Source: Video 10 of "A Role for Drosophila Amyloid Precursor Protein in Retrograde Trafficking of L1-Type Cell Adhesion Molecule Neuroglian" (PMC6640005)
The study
The authors use the giant fiber (GF) neurons of adult Drosophila to ask what APPL, the fly homolog of the Amyloid Precursor Protein, does in axonal transport. They live-image GF axons in the cervical connective of isolated central nervous systems by confocal microscopy.

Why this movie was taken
It belongs to a set of three (Videos 8-10) comparing control axons with axons expressing wild-type APPL or secretion-deficient APPL-SD, which lacks the secretase cleavage sites. By listing order this is probably APPL-SD, but the file carries no genotype label, so this is unsure. The single grey channel is Nrg-GFP, the tagged cell adhesion molecule Neuroglian, which marks vesicles and the axonal membrane; R68A06-Gal4 drives expression after GF terminals form. Printed labels put the soma at left and the synapse at right. The two horizontal bands are presumably the two GF axons. Axon sections were photobleached when necessary to reduce membrane background; whether and when that applies here is not stated. Recordings were made at 1-2 frames per second; the exact rate and scale are not given for this file.

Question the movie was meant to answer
How do Nrg-GFP vesicles behave in these axons, do they move, and in which direction?

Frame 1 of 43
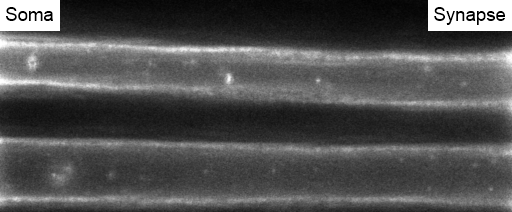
The two giant fiber axons run side by side through the cervical connective, carrying the fly's escape command from the brain to motor circuits in the thorax. Each depends on its distant soma for membrane proteins such as Neuroglian, an L1-type adhesion molecule. In fly axons generally, microtubules point plus-end out, so kinesins carry new vesicles toward the synapse, while dynein returns endocytosed cargo toward the soma for degradation. The experiment asks whether APPL, probably the secretion-deficient form here, alters this traffic of Nrg-GFP carriers.

At this moment both axons appear intact and smooth-walled, with Nrg-GFP concentrated along their plasma membranes, where Neuroglian normally resides. The haze inside them probably comes largely from membrane above and below the focal plane. Within the upper axon, a large carrier on the soma side has a bright rim and dimmer centre, as expected if Nrg-GFP sits in the limiting membrane of an endosome or multivesicular body, although a cluster of small vesicles could look similar. A compact, bright carrier lies farther along, with smaller puncta beyond it. The lower axon holds a diffuse cluster and several faint puncta. Neither axon looks swollen or jammed with cargo, but one frame cannot show which carriers move, or in which direction.

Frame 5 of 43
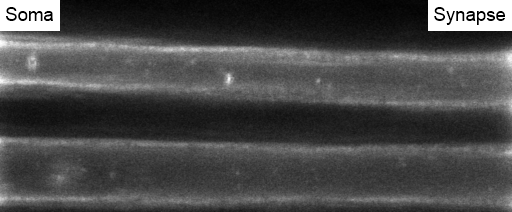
Fast axonal transport is running in both directions through the giant fibers. The longest run is somaward: toward the synaptic end of the lower axon, a faint Nrg-GFP punctum covers about 1.3 axon widths toward the soma in four frame intervals. Its steps are long and unbroken, as expected of a dynein-driven carrier. In earlier work on these axons, one class of retrograde Neuroglian vesicle also moved fast and steadily (PMC5570280).

Delivery runs at the same time. A mid-axon punctum in the lower axon travels synapseward by rather more than half an axon width, and another near the synaptic end of the upper axon makes a similar but shorter run. Sustained one-way travel argues against diffusion and fits kinesin, although neither motor is seen.

Other cargo is held. The ring-like carrier, the compact bright one, the small punctum beyond it and a punctum just synapseward of the lower axon's diffuse cluster stay put, perhaps tethered or held by opposing motors. The cluster's outline shifts in place, probably from small vesicles rearranging or changing focus. Because other puncta travel the same axons, transport is not generally blocked.

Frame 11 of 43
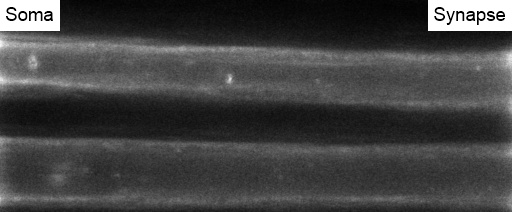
Neuroglian carriers in the giant fibers move in bouts rather than at one constant speed, and this holds in both directions. In the lower axon, the mid-axon Nrg-GFP punctum covers most of an axon width toward the synapse within about three frame intervals, then nearly stops and holds its place. In the upper axon, the punctum near the synaptic end keeps going for another half axon width, then also slows almost to a halt. Such run-then-pause patterns suggest kinesin-driven vesicles whose motors detached, met an obstacle or were opposed by dynein; the movie cannot separate these.

The faint somaward carrier in the lower axon continues by roughly two thirds of an axon width to frame 8, where it too slows sharply. A punctum still farther somaward at frames 9-10 may be the same vesicle restarting before it is lost.

At the soma end of the upper axon, a very faint punctum enters and moves synapseward over frames 6-9, toward the ring-like carrier. The ring-like and compact carriers remain parked, so prolonged immobility affects particular cargoes rather than whole axons. The punctum synapseward of the diffuse cluster, still since the start, begins to creep toward the synapse by the end.

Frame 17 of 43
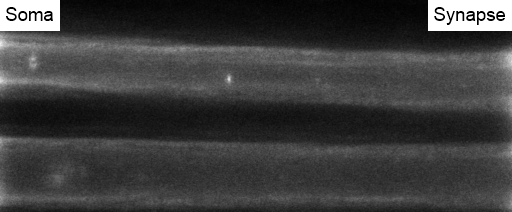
A parked carrier has been released. The small Neuroglian punctum just synapseward of the diffuse cluster in the lower axon, still for the first nine or so frames, now makes the steadiest anterograde run of this interval. It advances in small, similar steps, covers nearly half an axon width by frame 16, then halts and blurs at frame 17. Even, one-way progress fits kinesin, and the start from rest shows that a stationary vesicle need not be permanently tethered. It is slower than the earlier bout by its mid-axon neighbour, so individual carriers differ in speed, perhaps through motor number or local microtubule obstacles.

The two earlier runners have paused. The mid-axon punctum holds its place and fades, probably from focus change or bleaching, not delivery to the membrane. The one near the synaptic end of the upper axon stays in place but can still be seen at frame 17.

In the upper axon, a very faint punctum emerges synapseward of the ring-like carrier, slows and stops. It is probably the one that approached from the soma side, which would mean that traffic can pass a parked organelle. The ring-like carrier stays put and the compact one only jitters about a fixed point. No retrograde run is visible in this interval.

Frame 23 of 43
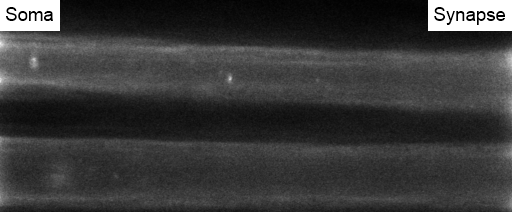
A single Neuroglian carrier reverses direction. The lower-axon vesicle that had just run synapseward blurs at its turning point at frame 17, is sharp again at the same place at frame 18, then travels back along the same line toward the soma. It covers a little less than half an axon width by frame 23, with larger steps toward the end. Because a spot can be followed in nearly every frame, with no second one beside it, one vesicle switching from kinesin- to dynein-led motion is much the likeliest reading. Purified kinesin and dynein sharing one vesicle produce the same runs, pauses and reversals in vitro (PMC10662051), although no motor is seen here.

In the upper axon, the carrier that had paused near the synaptic end starts again, speeds up and reaches the edge of the field by frame 21. Its halt was therefore a pause between anterograde bouts.

The compact carrier barely shifts and the punctum beyond it holds its place. The ring-like carrier draws into a smaller, narrower oval and loses its dim centre, which could reflect rotation, focus or membrane remodelling. The diffuse cluster dims without travelling.

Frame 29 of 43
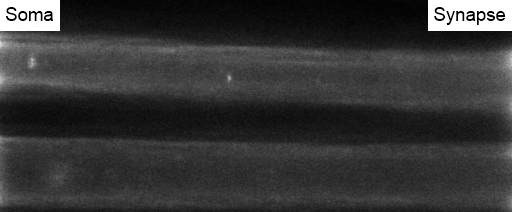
The reversed carrier keeps running toward the soma, while a new delivery run starts in the same axon. The retrograde vesicle covers nearly half an axon width more by frame 28, dim but followable. At frame 29 it is faint and no nearer the soma, so it appears to have stopped short of the diffuse cluster; nothing shows that it docked or fused there. By then its return has carried it past the place where it was parked at the start, so the reversal was no brief slip backward.

From about frame 25, a faint, blurred Nrg-GFP punctum near the edge of the lower axon moves steadily synapseward, covering about a third of an axon width by frame 29. Its small, even steps fit a kinesin-driven carrier slightly out of focus. Both directions are therefore served at once within a short stretch of one axon.

The diffuse cluster stays in place, probably as small membranes above or below focus. In the upper axon, the compact carrier stays within its usual jitter and the small punctum beyond it fades in place. The ring-like carrier remains a smaller oval with a bright core instead of its former dim centre. Rotation, focus change or real condensation could explain that; the movie cannot separate them.

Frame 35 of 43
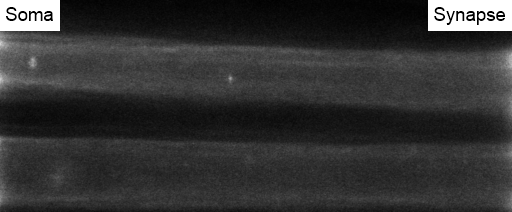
Anterograde delivery now dominates the lower axon. The Neuroglian carrier near the axon's edge, already creeping synapseward, accelerates and covers about 1.3 axon widths over six frame intervals. It never reverses, but its steps are uneven: slow at first, faster to frame 32, shorter into frame 33, then longer again. This fits a kinesin-driven vesicle that slows briefly without losing its track, perhaps at an obstacle or during a short opposing pull by dynein. It is sharpest around frames 31-32 and faint by frame 35, probably because it drifts through the focal plane rather than because it delivers its cargo.

Fainter carriers head the same way. One enters at the soma end around frame 32 and advances in small steps. A dim punctum behind the main runner creeps synapseward from frame 32. The vesicle that had reversed toward the soma probably turns synapseward again, moving about a third of an axon width by frame 32. It is very weak and approaches a faint stationary spot, so this second reversal is less secure than the first.

The ring-like and compact carriers remain parked, and the diffuse cluster stays put. The small punctum beyond the compact carrier is lost without visible travel. No retrograde run is clear here.

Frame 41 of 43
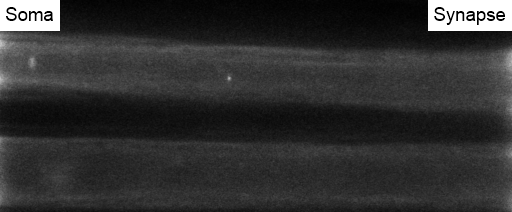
Synapseward traffic in the lower axon continues as faint carriers. The main runner takes one more long step by frame 36, then becomes too faint to follow. Behind it, another Nrg-GFP punctum advances about half an axon width toward the synapse over frames 35-38 and stops at frame 39, after which it cannot be followed. The carrier that entered at the soma end moves steadily in small steps, covering about half an axon width by frame 41 as it approaches the diffuse cluster. A dim mid-axon punctum creeps synapseward by about a quarter of an axon width, then slows. All four head toward the synapse, as expected of kinesin-driven delivery, and they move at different speeds. No retrograde run is clear, though carriers this faint could easily be missed.

The large cargo in the upper axon remains held. The compact carrier ends only marginally closer to the soma, a shift too small to call a retrograde run and compatible with give in a tether. The ring-like carrier keeps its position and its smaller, bright-cored outline, so its earlier change has persisted; lasting tilt or focus change and condensation both remain possible. The diffuse cluster loses brightness along with its surroundings, without travelling, which points to bleaching rather than dispersal.

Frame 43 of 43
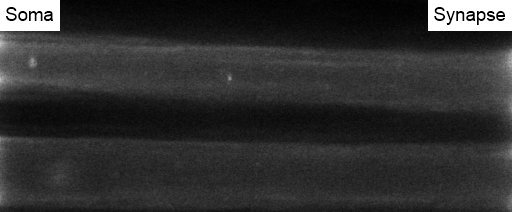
Little changes over these last two frame intervals. In the lower axon, a faint mid-axon Neuroglian punctum appears to move synapseward by about a third of an axon width, most of it by frame 42. It is weak enough at frame 42 that the run is only probable. The slower punctum behind it holds its place. The diffuse cluster keeps its position, and the compact and ring-like carriers stay parked in the upper axon.

Overall, small Nrg-GFP carriers move in both directions. Anterograde runs are more numerous, but two retrograde runs are clear: a fast one in the lower axon at the start, and a slower one by a vesicle that had first run toward the synapse and then reversed. The largest cargoes never travel, whereas at least one small stationary vesicle later set off. That fits kinesin and dynein working on mobile vesicles, sometimes on the same one, alongside organelles that are held for longer, though no motor is seen. Whether APPL alters this balance requires comparison across genotypes, and this file's genotype is unconfirmed.

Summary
The giant fibers rely on motor-driven transport to move Neuroglian between soma and synapse. Over 43 frames (roughly 20-45 s at the stated recording rate), both axons stay intact and unswollen while small Nrg-GFP carriers travel in bouts. At the start, a fast carrier in the lower axon runs about two axon widths toward the soma by frame 8, while others in both axons run synapseward and then pause. The upper-axon runner restarts and reaches the edge of the field by frame 21. In the lower axon, a vesicle parked until about frame 9 runs synapseward to frame 16, reverses, and runs somaward to frame 28. From frame 25 to 36 another carrier runs synapseward, slowly and then fast, and several fainter carriers follow in that direction. In the upper axon, the ring-like and compact carriers stay parked throughout, as does the lower axon's diffuse cluster. Kinesin and dynein are the likely motors, known from other axons but not seen here. Nrg-GFP dims by nearly half, probably mostly from bleaching, so late puncta are harder to detect.

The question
Yes, Nrg-GFP vesicles move, in both directions. Toward the synapse, clear runs occur in the lower axon (frames 1-8, 10-16, 25-36 and 32-41, with a shorter one at 35-38) and in the upper axon (frames 1-10, restarting at 17-21). Toward the soma, two runs are clear, both in the lower axon (frames 1-8 and 18-28). The largest carriers show no net transport from frame 1 to 43. Anterograde runs are more numerous here, but the number is small. In both companion recordings (Videos 8 and 9), most tracks I could follow instead run somaward. In earlier work with Nrg-GFP in these axons, only about 31% of visible vesicles moved anterogradely, many of those being very faint (PMC5570280). With no genotype label, one recording each and no exact frame rate or scale, I cannot give speeds or attribute the difference to APPL or APPL-SD.

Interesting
First, one vesicle starts from rest, runs toward the synapse, reverses and runs back past its starting point, and may then turn again. The first reversal is followed almost frame by frame, so confidence is high; the second turn is weak. It implies that both motors can act on one Neuroglian carrier. Faster imaging of sparsely photoactivated Neuroglian, with kinesin or dynein knockdown, would test how the switch is made.

Second, large carriers stay parked while small ones move. They may be tethered endosomes or lysosome-related organelles. The immobility is clear; their identity is a guess. The ring-like one shrinks in outline and loses its dim centre around frames 16-24 without recovering, which could be a lasting tilt, focus change or condensation. Co-imaging Rab5, Rab7 and Lamp1 markers in three dimensions over longer recordings would test it.

Third, axonal Nrg-GFP dims along the middle of the field but stays brighter at both ends, increasingly so with time. Unbleached Neuroglian may be diffusing in along the membrane, implying a mobile pool not anchored to the ankyrin-spectrin skeleton. Confidence is low: the companion movies show a similar gradient, and uneven illumination or scanning could produce it. Measuring recovery of a bleached segment over time, with wild-type and ankyrin-binding-deficient Neuroglian and fixed axons as a control, would separate these.

